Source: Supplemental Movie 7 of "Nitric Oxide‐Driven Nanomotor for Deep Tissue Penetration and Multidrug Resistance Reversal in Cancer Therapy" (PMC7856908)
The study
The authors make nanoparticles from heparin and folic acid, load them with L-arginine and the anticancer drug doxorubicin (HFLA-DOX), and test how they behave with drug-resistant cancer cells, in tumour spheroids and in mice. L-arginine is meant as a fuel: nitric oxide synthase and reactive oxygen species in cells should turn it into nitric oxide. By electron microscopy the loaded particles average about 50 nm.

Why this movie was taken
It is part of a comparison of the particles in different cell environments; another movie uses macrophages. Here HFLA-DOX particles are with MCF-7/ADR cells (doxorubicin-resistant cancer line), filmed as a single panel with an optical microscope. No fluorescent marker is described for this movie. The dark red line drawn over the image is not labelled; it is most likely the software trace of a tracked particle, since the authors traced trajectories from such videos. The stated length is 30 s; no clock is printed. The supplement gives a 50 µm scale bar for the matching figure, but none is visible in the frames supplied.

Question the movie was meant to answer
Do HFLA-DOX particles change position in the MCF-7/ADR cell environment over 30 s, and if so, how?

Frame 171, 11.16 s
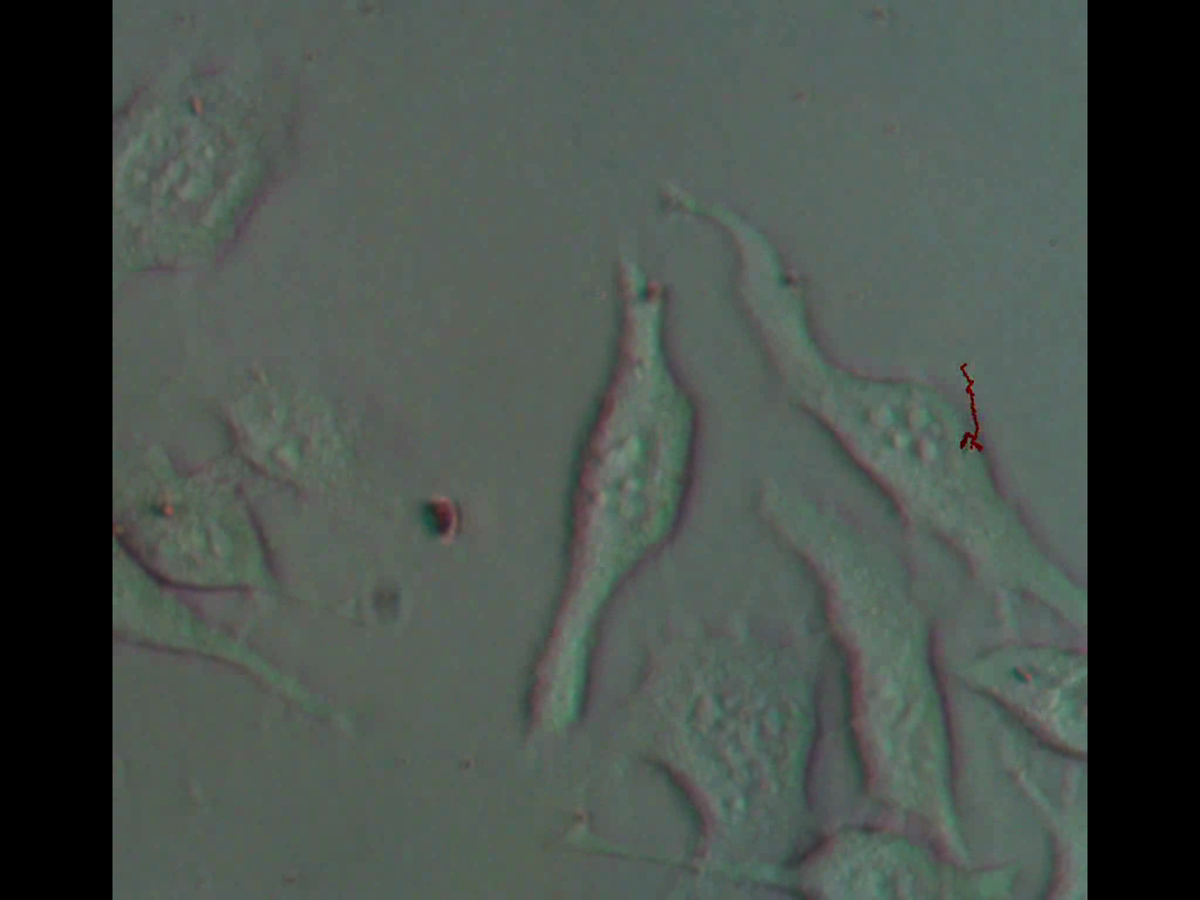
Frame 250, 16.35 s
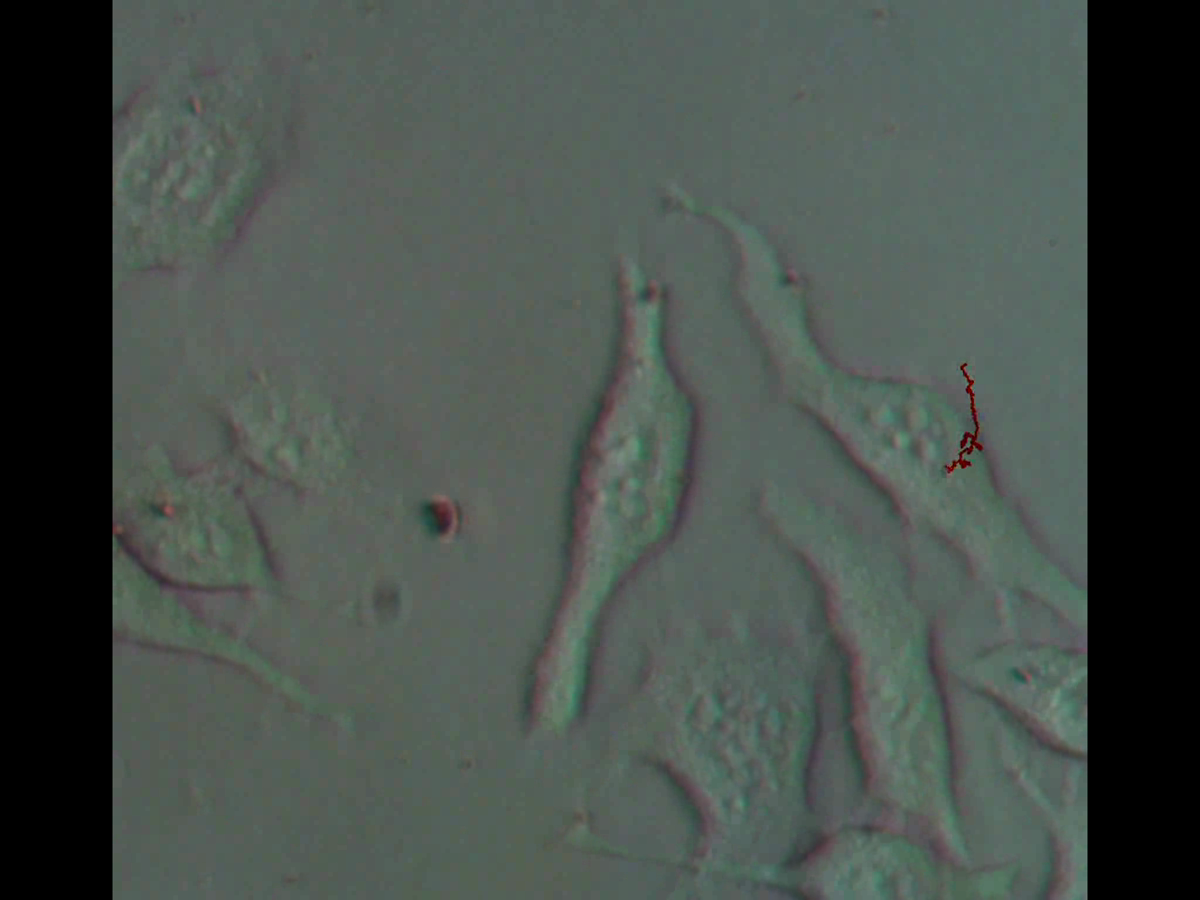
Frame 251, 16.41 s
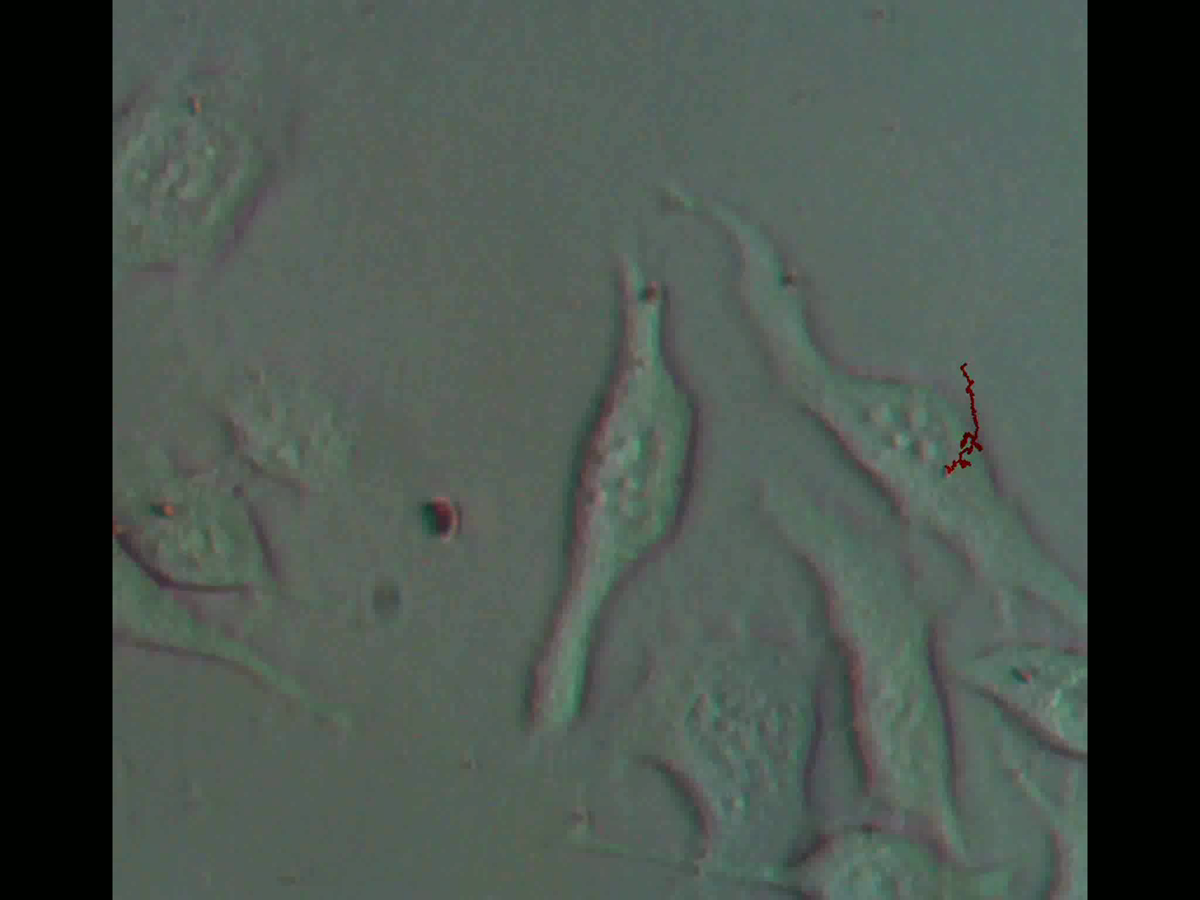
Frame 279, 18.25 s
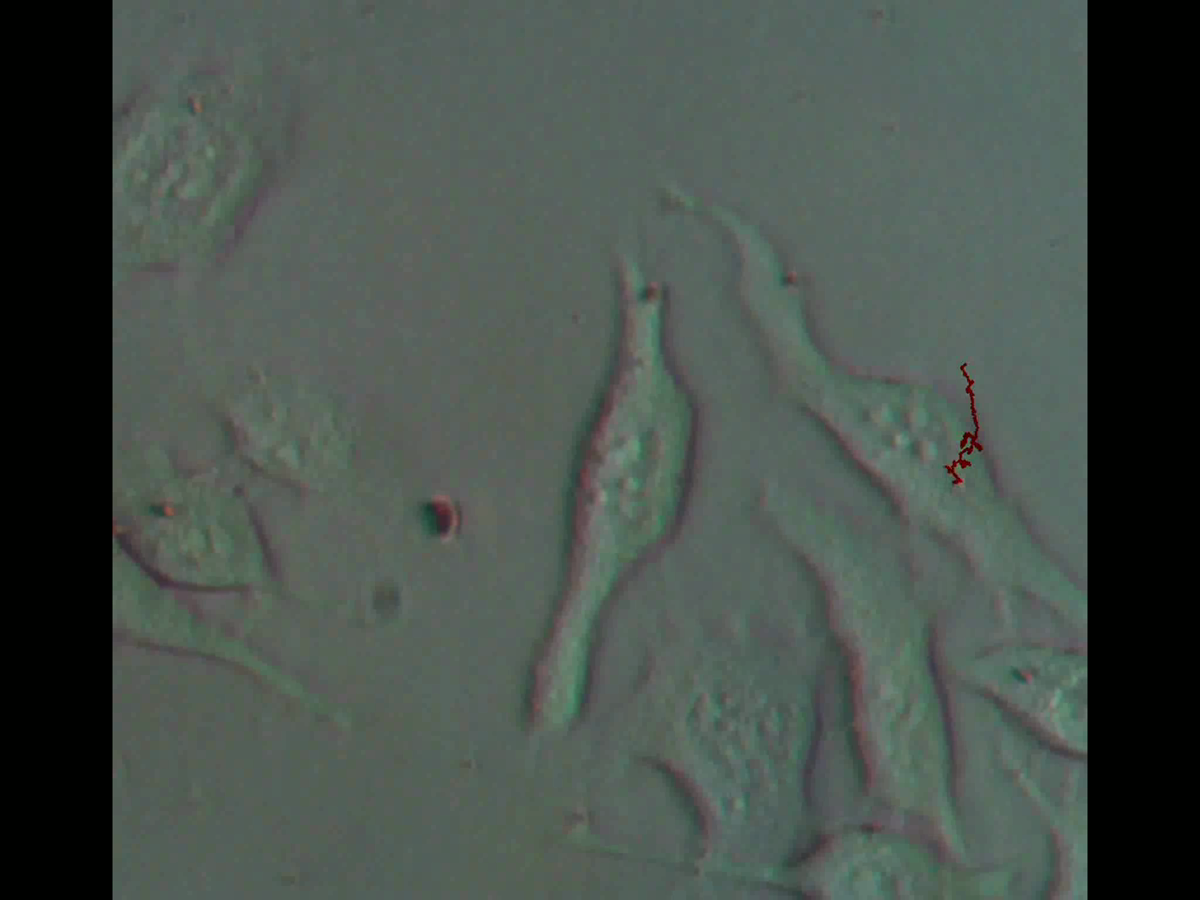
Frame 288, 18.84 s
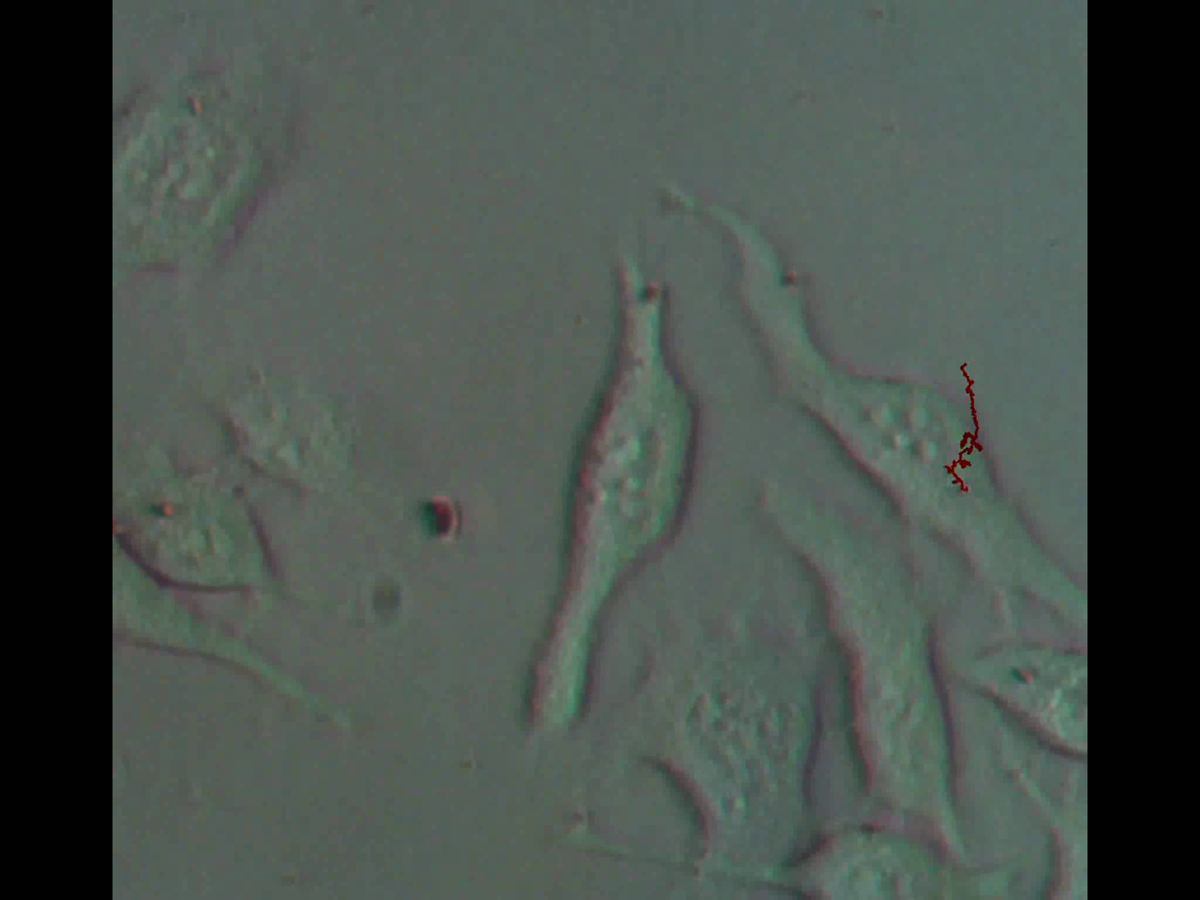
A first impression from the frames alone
Two particles beside different cells share course changes, pointing to medium flow rather than nitric oxide propulsion. Seen and recorded in the earlier notes: from about 10 s the second particle drifts in nearly the same net direction as the tracked one. It turns with it at about 17-18 s, and both nearly stop advancing after about 24 s. The cells and the stuck objects stay fixed, so stage motion does not explain this. Inference: independent self-propelled particles should not turn together, so a shared, changing current is the simplest source. It bears directly on the movie's question because the drawn path alone would look like cell-driven motility. The second particle's identity is unknown and only two particles are compared.

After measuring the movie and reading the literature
Particles drift together, suggesting flow in the dish
A particle presented as swimming by itself near cancer cells drifts in the same general direction as one faint second speck, and in three other movies of the paper most loose specks also drift one way, so a current in the liquid may explain much of the motion, although no inert tracer was filmed to prove it.

The deciding test, inert beads in the same dish, is not available, and no HF-DOX movie is supplied. What follows shows shared drift; its cause is inferred.

Movie 7 highlights one particle. Carried particles should move alike; independent swimmers should not. A second, much fainter speck is visible left of the spindle cell. Between 10 and 25 s it moves down and left, as the marked particle does, but at 40 against 7 degrees from vertical and 4.1 against 7.1 px/s. Both go left, right, then left again, with reversals up to 2-3 s apart, and both nearly stop advancing after 24 s. Cells stay put to about 2 px. Agreement of velocity is modest: p about 0.02 in the first reader's selected window, 0.02 or 0.21 over the whole movie, none in the first 10 s. One of 20 empty windows beat the second speck in a blind search. So two particles in Movie 7 suggest a current without proving one.

The other movies carry more weight. In Movie 9, 4 of 4 mobile specks travel upward, though their turns do not match and one heads well to the right. In Movie 8, with macrophages, described as showing no movement, 5 of 6 tracked floaters travel 79-156 px rightward; the sixth agrees poorly, partly through a tracking jump. In Movie 3, with nitric oxide synthase inhibited, 4 of 4 floaters go upward, two of them clearly. In both, the marked particles hardly move. The natural inference is that marked particles there are attached while loose ones drift, so the comparison may not isolate fuel. Attachment was not tested, and the floaters are unidentified and at another height.

The paper fits a parabola to the mean squared displacement and concludes self-propulsion. By eye its ten HFLA-DOX paths lean to one axis, as drift would give, but no start points are drawn and dishes may be pooled. PMC6744498 had already shown that convection bends this curve upward and that joint movement reveals it. An established estimate adds weight: a 50 nm sphere in water loses its orientation in under a millisecond, so seconds of self-steering would be surprising; visible specks are presumably aggregates, which turn more slowly.

I judge flow the main cause at about 65%. Propulsion on top of flow is not excluded. Movies 1 and 2 were not opened. This is a likely new case of a known pitfall, limited to four optical movies.

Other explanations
A. NO self-propulsion as main cause (paper's reading), about 15%. For: long HFLA-DOX against compact HF-DOX paths; marked particles hardly move in Movies 3 and 8; weak turn agreement. Against: one-way motion within each dish and floaters that drift in both 'no motion' movies.
B. Flow plus real propulsion or intermittent sticking, about 15%. For: up to 2-fold speed differences and no agreement in the first 10 s. Not separable here.
C. Stage or camera motion: excluded by fixed cells.
D. Compression artefact or false second track, about 5%. For: 8x8 blocks and image refreshes at frames 251 and 402, and 1 of 20 empty windows scoring higher. Against: the speck is visible by eye and a repeat search gave the same path.
E. Attraction to cells: untested; the marked particle passes over a cell rather than stopping at its edge.

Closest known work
PMC6744498 (opened, passages), nearest: simulations show convection curves the MSD upward at long intervals and can be identified as joint movement of particles tracked together, then subtracted. Same pitfall and same test; general simulation, not these particles. What is left as new is only its application: a likely instance in this paper's movies.
PMC6393443 (opened, passages): earlier NO nanomotor paper including HFLA; straight paths in H2O2 and movement with MCF-7 cells attributed to NO. Passages returned contained no drift control.
PMC7856908 (source): attributes motion to propulsion.
PMC4334513 and PMC11354962: abstracts only. Five searches found no published reanalysis; limited evidence of absence.

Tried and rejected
A possible third speck over the upper-left cell seemed to move down about 130 px. An unanchored search did not recover it and scored within the range of 15 control windows, so it is not counted; had it been real, its continued advance after 24 s would speak against a shared stop. p values near 0 from overlapping windows and circular shifts were replaced by block shuffling. Full-field search of Movie 7 found no other clear mobile speck; in the coarse tile search the second speck scored 124.5 against a median of 105, beaten by several tiles. Floater turn correlations in Movies 3 and 8 were mixed in sign. My MSD for the marked trace (91 um2 at 3 s; 43.7 after removing mean drift) is not used: the scale is an estimate and the overlay coarse; removing a constant drift did not remove the upward growth. The early part of T2 in Movie 9 is a tracking error.

